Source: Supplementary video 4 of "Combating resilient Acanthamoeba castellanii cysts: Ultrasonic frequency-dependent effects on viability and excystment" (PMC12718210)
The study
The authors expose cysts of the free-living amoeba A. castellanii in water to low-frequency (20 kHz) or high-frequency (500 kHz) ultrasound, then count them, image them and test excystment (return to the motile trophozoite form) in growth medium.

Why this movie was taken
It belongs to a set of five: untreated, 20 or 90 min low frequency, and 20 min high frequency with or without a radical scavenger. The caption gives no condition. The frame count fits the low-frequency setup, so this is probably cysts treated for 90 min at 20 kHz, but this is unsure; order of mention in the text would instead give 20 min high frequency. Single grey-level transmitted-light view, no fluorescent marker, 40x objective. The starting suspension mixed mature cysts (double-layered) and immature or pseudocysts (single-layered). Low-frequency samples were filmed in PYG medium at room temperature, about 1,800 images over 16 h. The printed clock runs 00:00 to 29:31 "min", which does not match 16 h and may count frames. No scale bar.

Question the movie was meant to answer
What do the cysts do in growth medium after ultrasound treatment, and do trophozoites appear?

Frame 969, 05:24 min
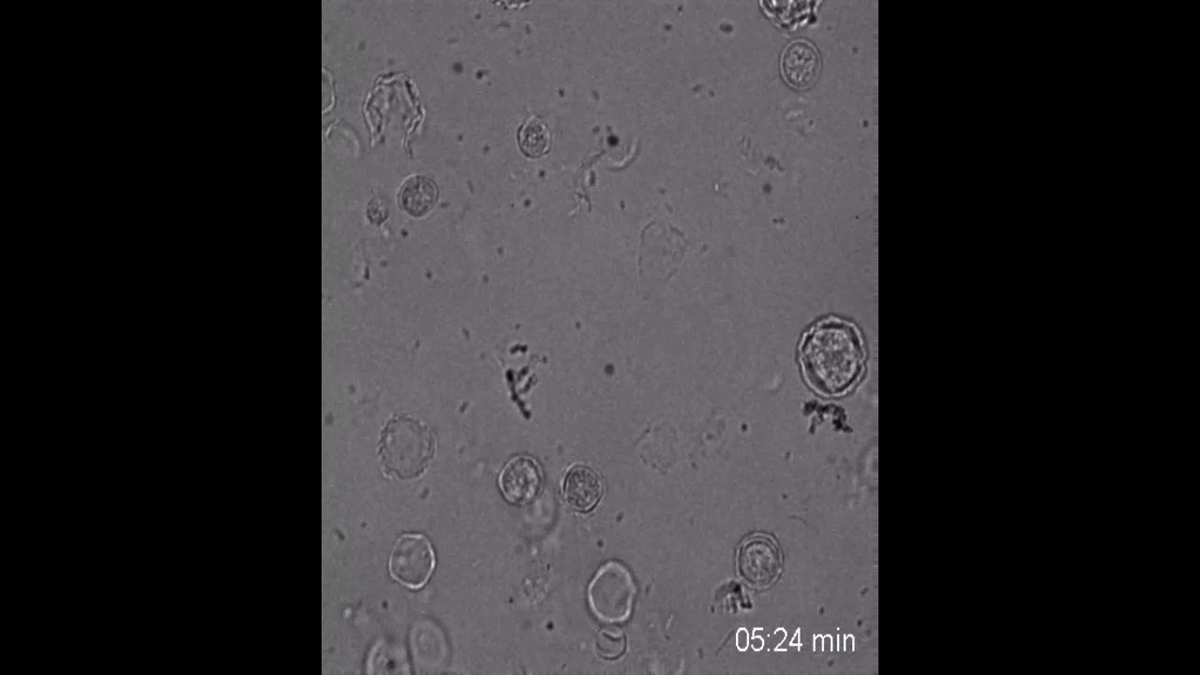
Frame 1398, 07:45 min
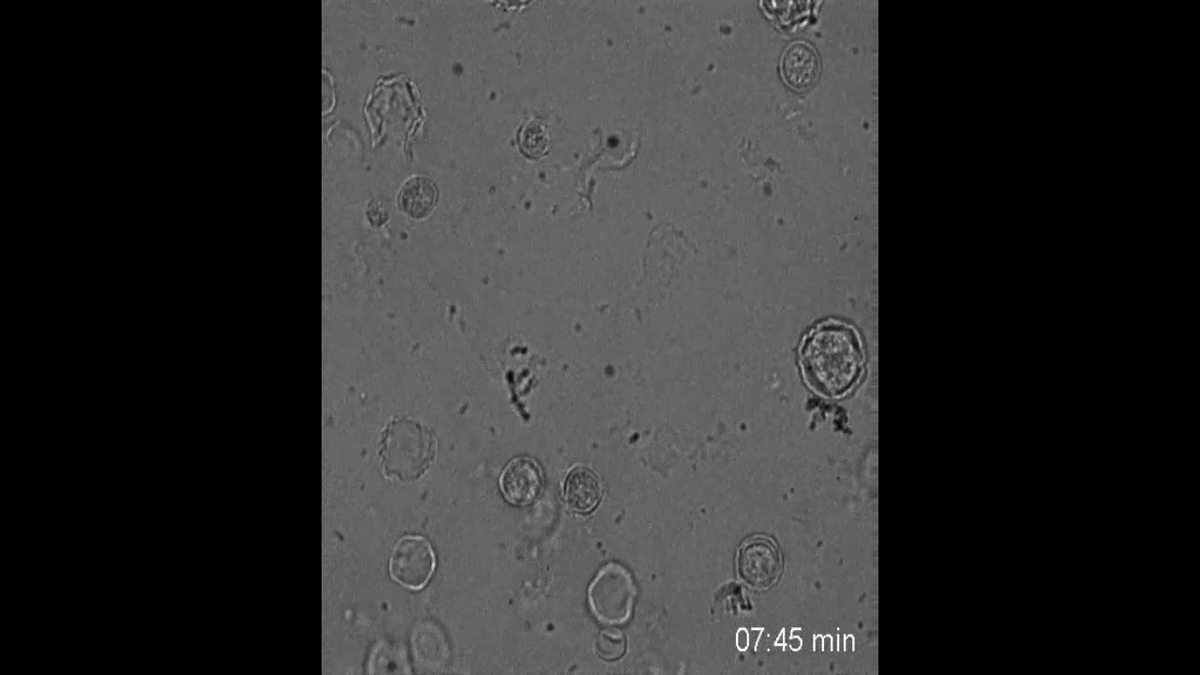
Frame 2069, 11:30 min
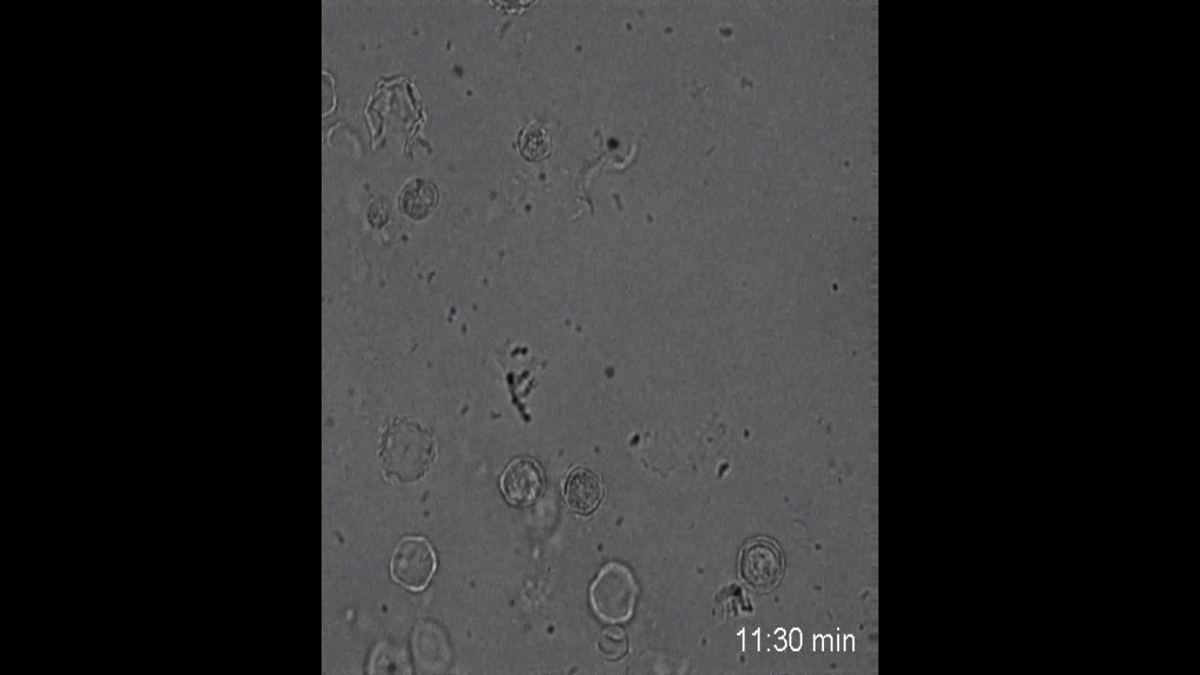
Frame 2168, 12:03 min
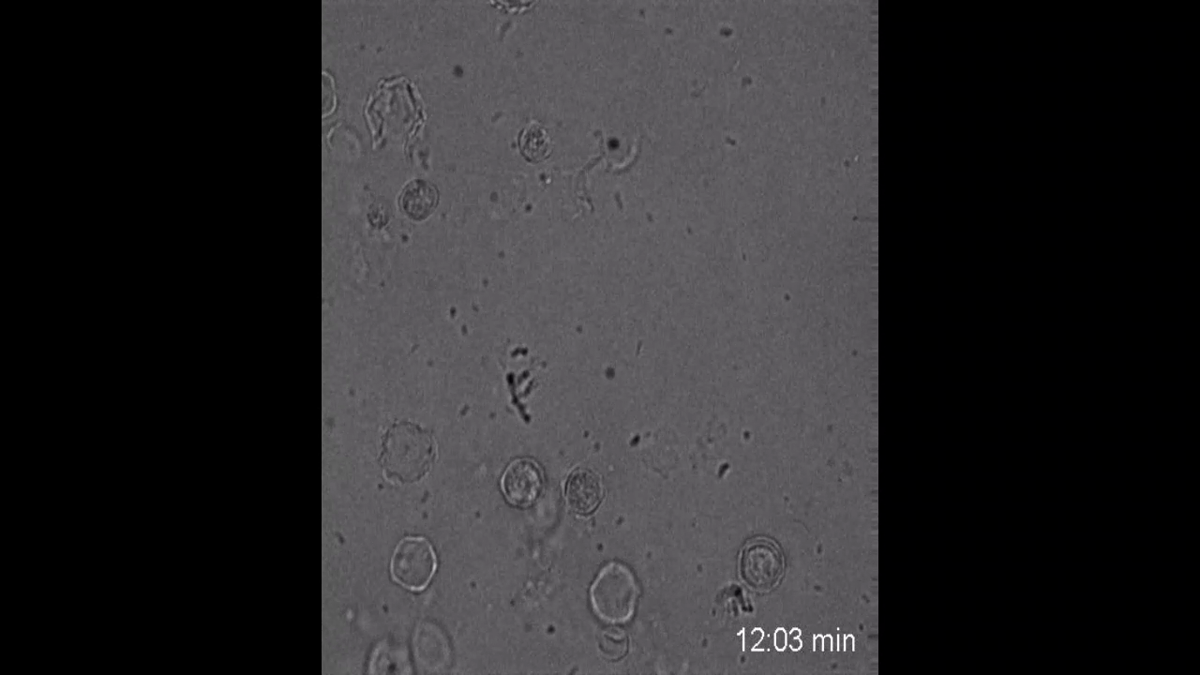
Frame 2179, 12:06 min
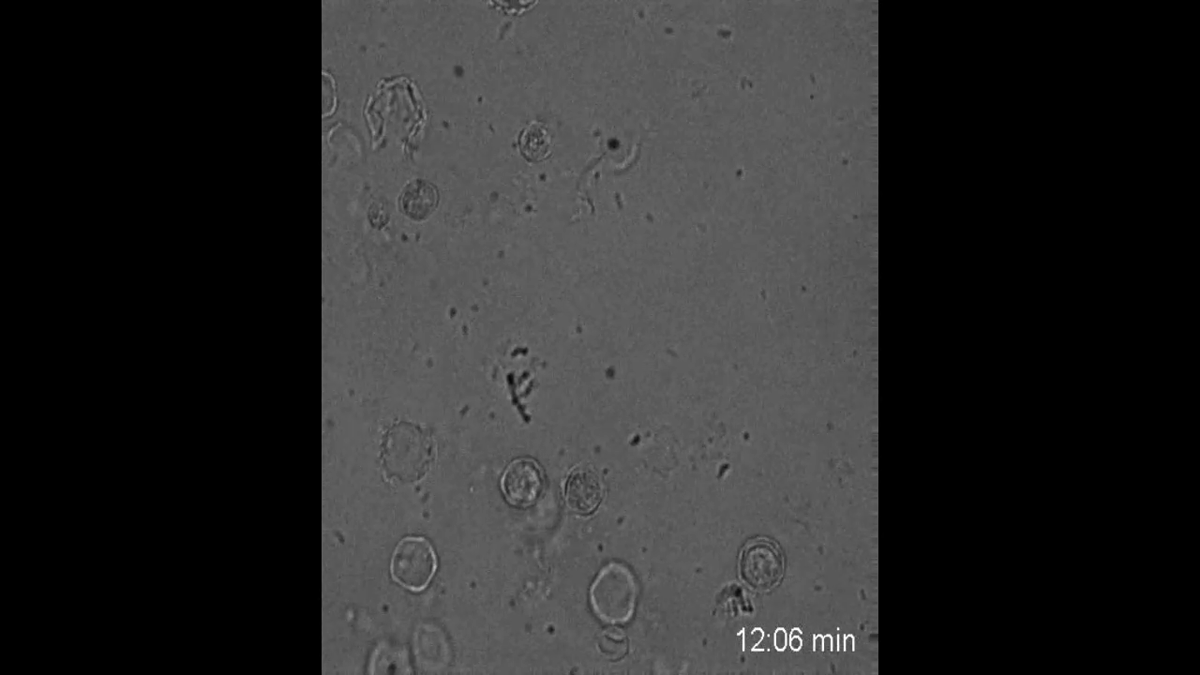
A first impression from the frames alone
A trophozoite stretches into three bodies on thin strands while hauling cysts. From the notes on frames I cannot re-examine closely here: two broad ends crawl in different directions with a small vacuolated body between them on straight strands, spanning about five diameters of the large cyst at 08:57. Inference: this could be delayed or failed cytokinesis pulled apart by traction, a multinucleate cell after stress, one cell stretched between two adhesions, or two amoebae joined by the same sticky material that later forms the raft. The last option is not in the notes and would link both passages to one cause. The small middle body might be a cytoplast left on the bridge.

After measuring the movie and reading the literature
One amoeba stretched into three linked bodies
Once in five films of amoeba cysts, a crawling amoeba appears as two spreading ends and a small middle body joined by long thin threads, which looks like a way of dividing by crawling apart already described in this species, though no nuclei and no final break can be seen.

This rests on one event in one of five movies, with no nuclear stain, no visible start and no visible break. Division is therefore an inference.

What is seen is clear. In seven of seven consecutive sampled images, 1567 to 1621, two broad crawling ends and a small vacuolated middle body are joined by two straight strands. Strand depth averages 7 to 15 grey levels, against 0.4 to 3 at the same places before the event, along 63 to 100% of each segment. Against full continuity, the depth falls to about zero at a few points, and is poorest at 1612 where debris crosses. At 1612 the chain spans about 389 px, some five diameters of the large cyst. The full form starts at 1567, not 1477; earlier frames show an amoeba at the edge and under the cyst. No event frame is a repeat. By 1657 the group has left, and the nearby cysts have gone too.

The reader offered several causes. Delayed division by crawling apart is the best: the ends spread and turn independently, as two motile halves would, and the strands taper into cell bodies. A cell merely stretched between adhesions remains possible. The reader's idea that one sticky material links this to the late raft is not supported, since that raft is dragged by an amoeba with no strands.

An even scan of every fourth kept frame found the form in none of the four other movies, while the same scan finds it in the main movie in 2 of 148 images. Briefer or fainter cases could be missed. Pulling of cysts by trophozoites is ordinary here, clear in movies 1 and 5. Conditions are unlabelled, so nothing can be said about ultrasound.

The source paper does not mention this. Its whole text, Figs 1 and 2 and the graphical abstract were examined, and its only supplements are the five movies. The mechanism is known: a 2020 study of A. castellanii ATCC 30010, the strain number used here too, describes 'stretchy cytokinesis', in which multinucleate cells that regain adhesion are torn apart by locomotion into bodies moving in opposite directions, with a bridge under tension until it breaks (PMC7374626). What is left is three bodies at once with a small one in the middle, in a culture of cysts placed in medium. That study never counted three nuclei in a cell, so a stained repeat could ask whether the middle body holds one. As it stands this is a good-looking single example of a described behaviour.

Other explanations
1. One cell stretched between adhesions, with a trailing body on the tether and no division. About 18%. For: the middle body is small and passive, the strand bends at it, no break seen. Against: both ends spread and crawl independently over several images.
2. Two or three separate amoebae joined by sticky material or debris. About 12%. For: debris adheres to amoebae and cysts, a raft is dragged at 4978-5050, and strand continuity is imperfect. Against: strands are even, 3-5 px wide and merge with tapered ends; the raft amoeba shows no such strands.
3. Cell fusion. About 3%. Nothing in the images favours it; PMC7374626 never saw fusion in time-lapse.
4. Debris threads, splice or compression artefact. About 2%. Against: seven consecutive images, no duplicated frames.

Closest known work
PMC7374626 (opened), A. castellanii ATCC 30010. Same: multinucleate cells on a surface are torn apart by crawling into linked bodies going in opposite directions, joined by a cytosolic bridge. Differs: those cells came from agitated trophozoite cultures; the text describes two linked bodies from a binucleate cell and budding of uninucleate siblings, which were not anucleate; cells with 3, 5, 6 or 7 nuclei were not detected; the bridge breaks in view. Its figures could not be viewed, so a multi-body chain may be pictured there. Left as new: one three-body chain with a small middle body, in a cyst culture placed in medium.
PMC5735089 and PMC6562445 (abstracts only): Dictyostelium adhesion-dependent and midwife-assisted division; no midwife cell is evident here.
Cyst hauling: no paper describing it found in two searches; PMC9806144 (abstract only) covers aggregation before encystment.

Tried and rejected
Ridge-path tracing against random lines: did not discriminate, since controls fell on cysts and equalled or exceeded the strand in some frames (1585, 1612, 1621); replaced by the same positions in pre-event frames. Automatic motion area: drift and jitter saturated it; a first run returned nothing. Replaced by an even visual scan of all five movies. Body areas: boundaries too loose to test volume. A long jointed object in movie 1 (frames 209-625) was considered as a second case; it keeps a bent fibrous shape with no spreading ends, so I read it as a dragged fibre, which is a judgement and not a test. Link to the late debris raft: moved by a granular amoeba without strands, so a common sticky cause is not supported.

